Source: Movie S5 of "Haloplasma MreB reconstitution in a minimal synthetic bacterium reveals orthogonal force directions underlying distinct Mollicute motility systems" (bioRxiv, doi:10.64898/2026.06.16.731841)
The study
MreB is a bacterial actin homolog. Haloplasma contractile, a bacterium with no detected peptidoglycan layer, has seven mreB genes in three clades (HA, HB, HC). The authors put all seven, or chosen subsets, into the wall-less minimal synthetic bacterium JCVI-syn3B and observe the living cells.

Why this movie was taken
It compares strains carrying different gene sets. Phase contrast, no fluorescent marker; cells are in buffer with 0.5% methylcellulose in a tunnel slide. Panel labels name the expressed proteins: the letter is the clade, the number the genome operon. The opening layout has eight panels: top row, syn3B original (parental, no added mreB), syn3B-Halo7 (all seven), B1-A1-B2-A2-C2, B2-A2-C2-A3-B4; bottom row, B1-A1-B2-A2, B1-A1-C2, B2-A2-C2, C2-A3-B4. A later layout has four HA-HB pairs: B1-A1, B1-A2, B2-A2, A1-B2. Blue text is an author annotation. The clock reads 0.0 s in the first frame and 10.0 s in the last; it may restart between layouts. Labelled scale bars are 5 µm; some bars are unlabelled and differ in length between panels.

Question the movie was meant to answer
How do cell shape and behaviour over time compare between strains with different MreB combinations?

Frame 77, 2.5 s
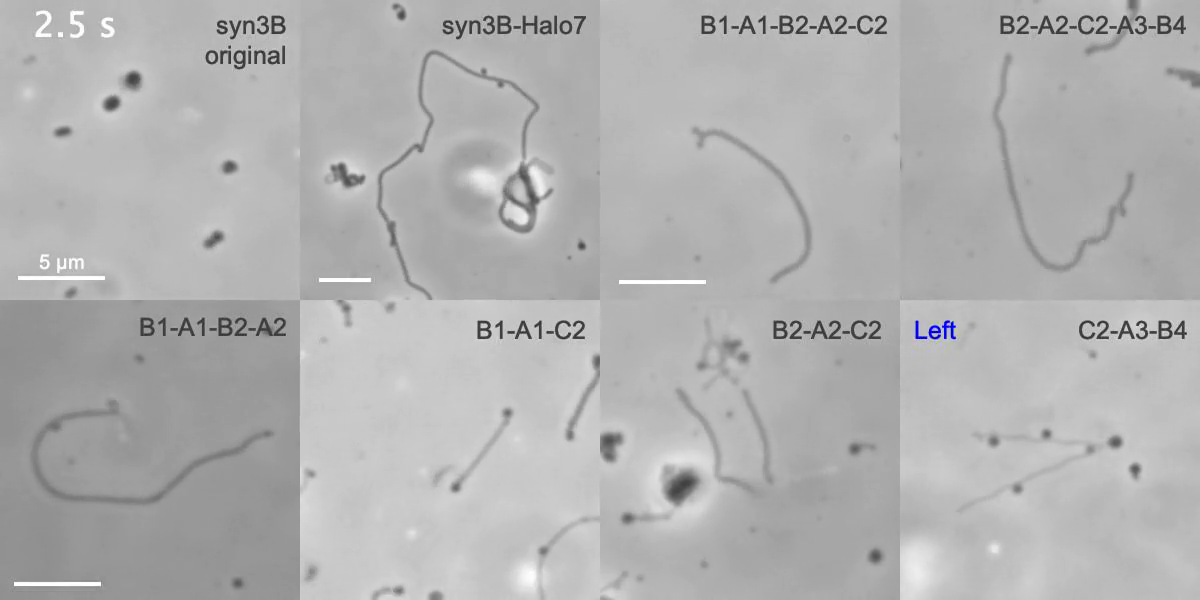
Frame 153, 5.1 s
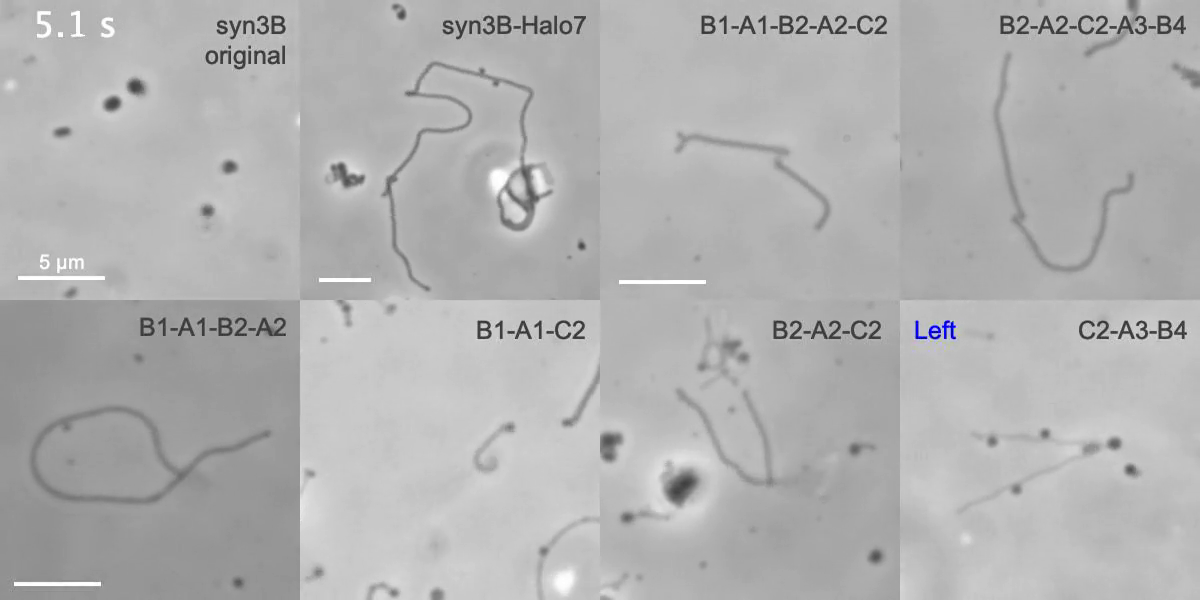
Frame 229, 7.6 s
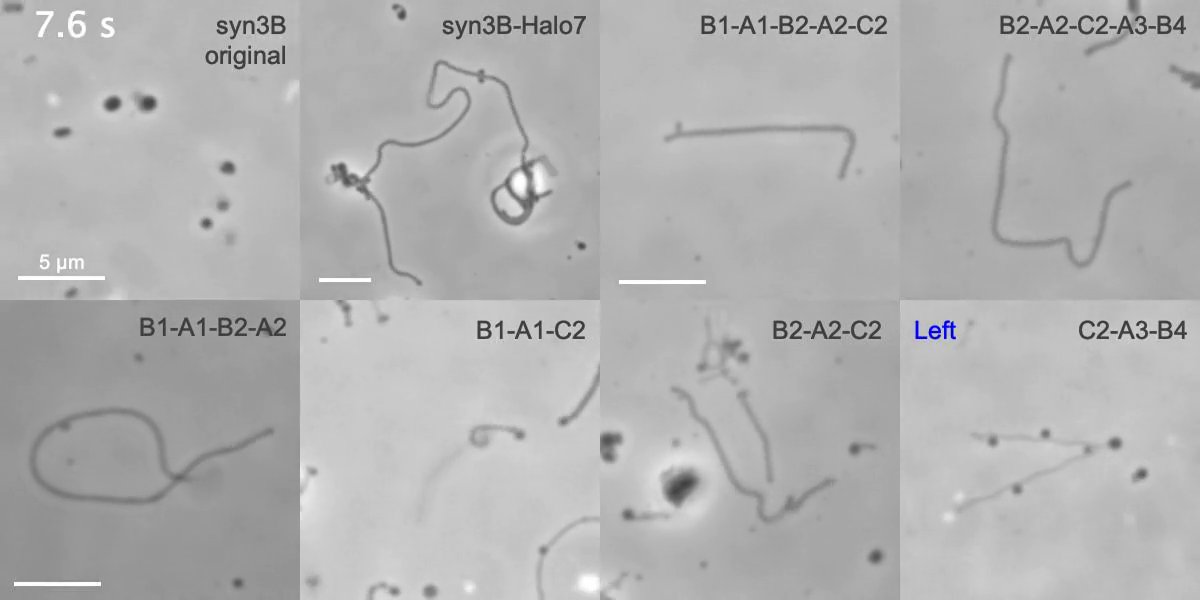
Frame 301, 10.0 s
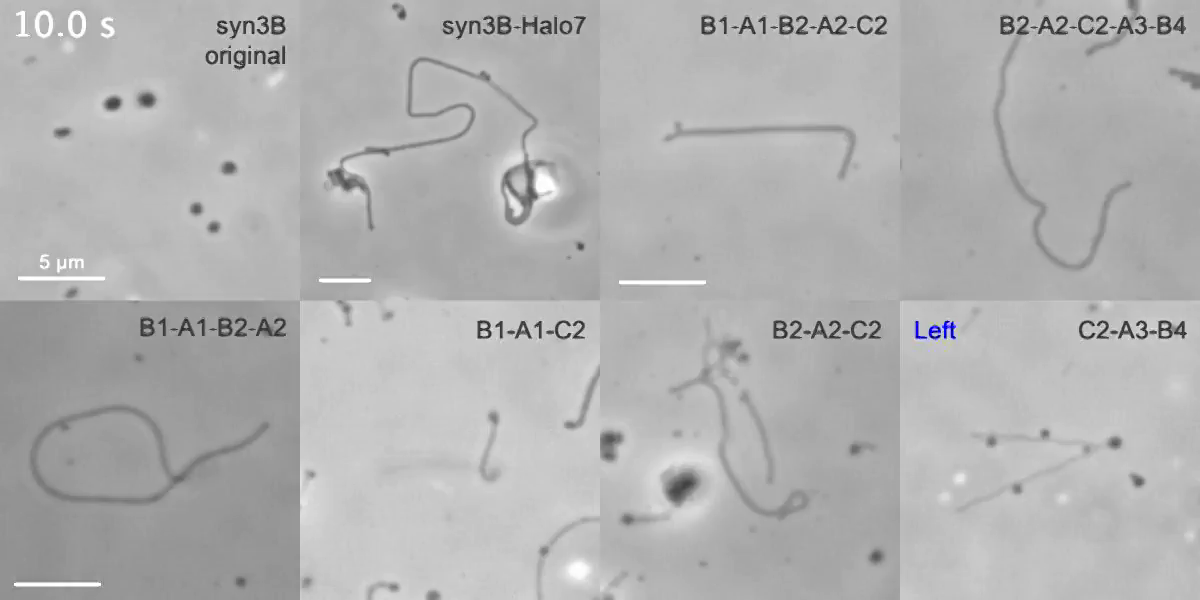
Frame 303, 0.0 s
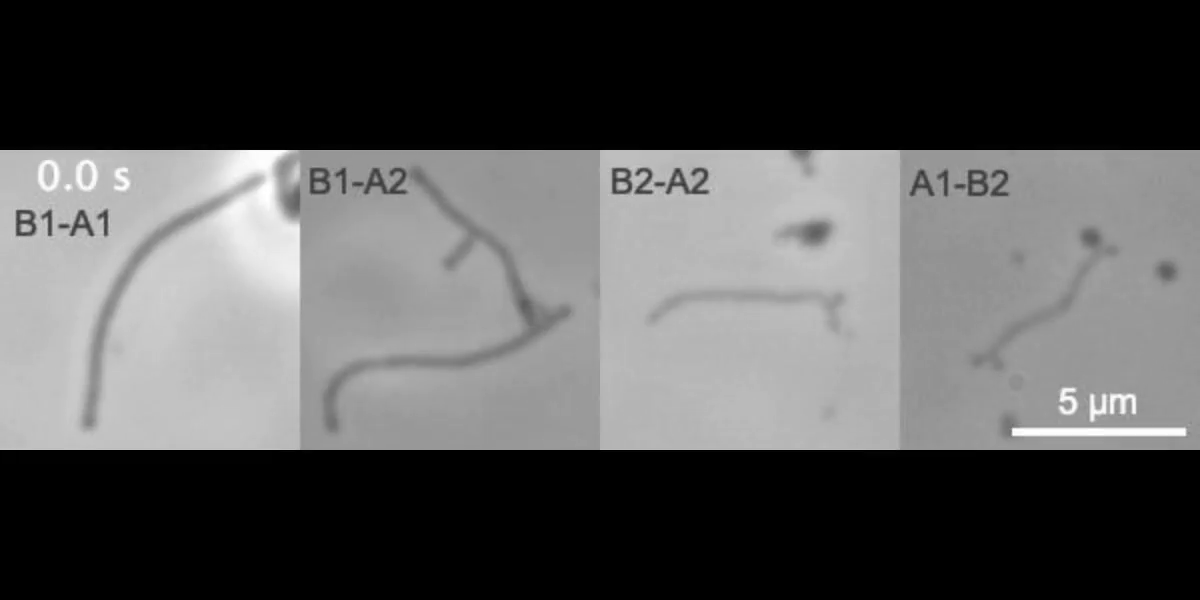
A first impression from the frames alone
A corner acts like a moving boundary between a curved and a straight cell state, and the straight state persists. Seen: the cell starts as an arc. Corners or steps appear near the fork (about 2.7, 4.8 and 5.5 s) and move toward the free tip. After the first, the cell relaxes back to an arc by 4.0 s. After the later ones, the part behind is straight by 6.3 s and stays straight to 10.0 s, while the last corner stalls short of the tip and leaves an L. Inference: the corner could be a domain wall between two preferred MreB-membrane shapes, with one reversible and one lasting conversion, starting repeatedly at the same end. An elastic bend escaping to a free end would not obviously leave a lasting straight state or stall before the tip. A stall from contact with the glass remains possible.

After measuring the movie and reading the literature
Travelling bends leave one synthetic cell straighter
In one filament-shaped synthetic cell, five sharp bends ran along the body in ten seconds and it ended straighter, but a switch between a curved and a straight state is not shown, and the paper already describes such bends and models them as a travelling two-state change.

The tests that would decide the two-state claim could not be run: the movie has one cell of this strain, no labelled MreB and no ATP-depleted control. What follows concerns one filament.

A wall-less synthetic bacterium carrying five Haloplasma MreBs grows as a thin filament, and sharp bends run along it. The first reader proposed that each bend is a boundary turning a curved cell straight. I traced the filament in all decoded frames and built a curvature kymograph.

The bends are real. All three listed corners start near the fork and travel toward the free tip at 4-19 um/s, and the body is straight from about 6.8 s to the end. But there are five events, not three: one runs into the fork at the start of the clip and one starts mid-body.

The final stall is not a new feature. A bend stands about 2.4-2.6 um from the tip in all four quiet windows, and three of four tipward corners end there. The fourth carries curvature farther, to 1.2-1.7 um.

The cell does not return to its earlier arc after the first listed corner. Curvature 7-11 um from the tip goes 0.113, 0.098, 0.056, 0.006 rad/um across quiet windows. Three distinct levels argue against two whole-body states. Two results cut the other way: the intermediate level could be a mosaic of straight and curved patches, because local values there are broad, and nearer the tip curvature first rose before falling. So two states are not shown, but not excluded.

Turning lost by the body was partly gained by the near-tip bend, but the neck by the fork also lost turning, so simple sweeping is only an inference.

The straight shape is unlikely to be a viewing effect: contrast, width and the fork look alike in both shapes. New sticking at the end is not seen; constant weak glass contact remains possible.

Neither of two other cells measured, each of another strain, leaves a lasting straight body: corners travel both ways in B2-A2-C2-A3-B4, and a B1-A1 corner stays put while much of the arc remains.

The paper already covers the core. It classes these movements, marks this cell in Fig. 3A, and models them as two structural states spreading cooperatively along the axis. Moving boundaries between two helical states are long described in Spiroplasma. What I did not find there, the changing resting curvature and the common stopping place, rests on one cell and is a lead only.

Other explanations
1. Wall between curved and straight stable states: about 15%, not excluded. For: sharp fronts, and a straight body after the last events. The intermediate mean of 0.056 could also be a mosaic: in that window the local curvature has quartiles 0.004, 0.041 and 0.148 rad/um, so straight and curved patches may coexist. Against: no return to the earlier arc, both travel directions, a mid-body start, and 0 of 2 comparison cells. A two-state LOCAL actuator, as in the authors' model, is a different and wider idea.
2. Glass contact alone sets the final L: about 10%. Position SD is 0.05-0.14 um in all quiet windows, so no NEW sticking is seen; tracing jitter limits this, and constant weak contact is not excluded.
3. Arc turned edge-on: under 5%. Contrast 36-43 grey levels and width 6.1-7.0 px in both states; both fork prongs stay visible.
4. Drift or splicing: under 2%. A fixed particle has SD about 0.1 px.

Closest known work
Nearest: the source preprint 10.64898/2026.06.16.731841 (opened). Same cell, same travelling bends, and a two-state propagating model. Left over: the resting curvature after each passage and the near-tip stopping place, in one cell.
PMC8432965 (opened, passages): Spiroplasma kinks as moving boundaries between two helical states, cooperative and sometimes reversing; twist, not bending.
PMC9710875 (opened, passages): Spiroplasma MreBs in syn3B switch helicity, bimetal-strip proposal; same chassis, different motion.
PMC9663586 and PMC13310577: search abstracts only, not opened.
One search on curved/straight bistability in bacterial cells gave nothing closer.

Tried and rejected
Not run, and needed for the two-state claim: kymographs of many free cells of this strain (one cell in the movie), a two-class test of curvature (one cell, four quiet windows are too few), ATP depletion, moving ATPase-mutant controls and labelled MreB (no such movie).
Tested without support: edge-on rotation, new sticking at the end, stage drift. A first particle correction failed with empty values because of a wrong crop and was repeated.
Limits: tracing is unreliable at the overlapping step (4.9-5.5 s), the prong chosen at the fork varies, so positions are measured from the tip, and the B1-A1 trace cuts across its loop. Rates for corners come from guided peak tracking.

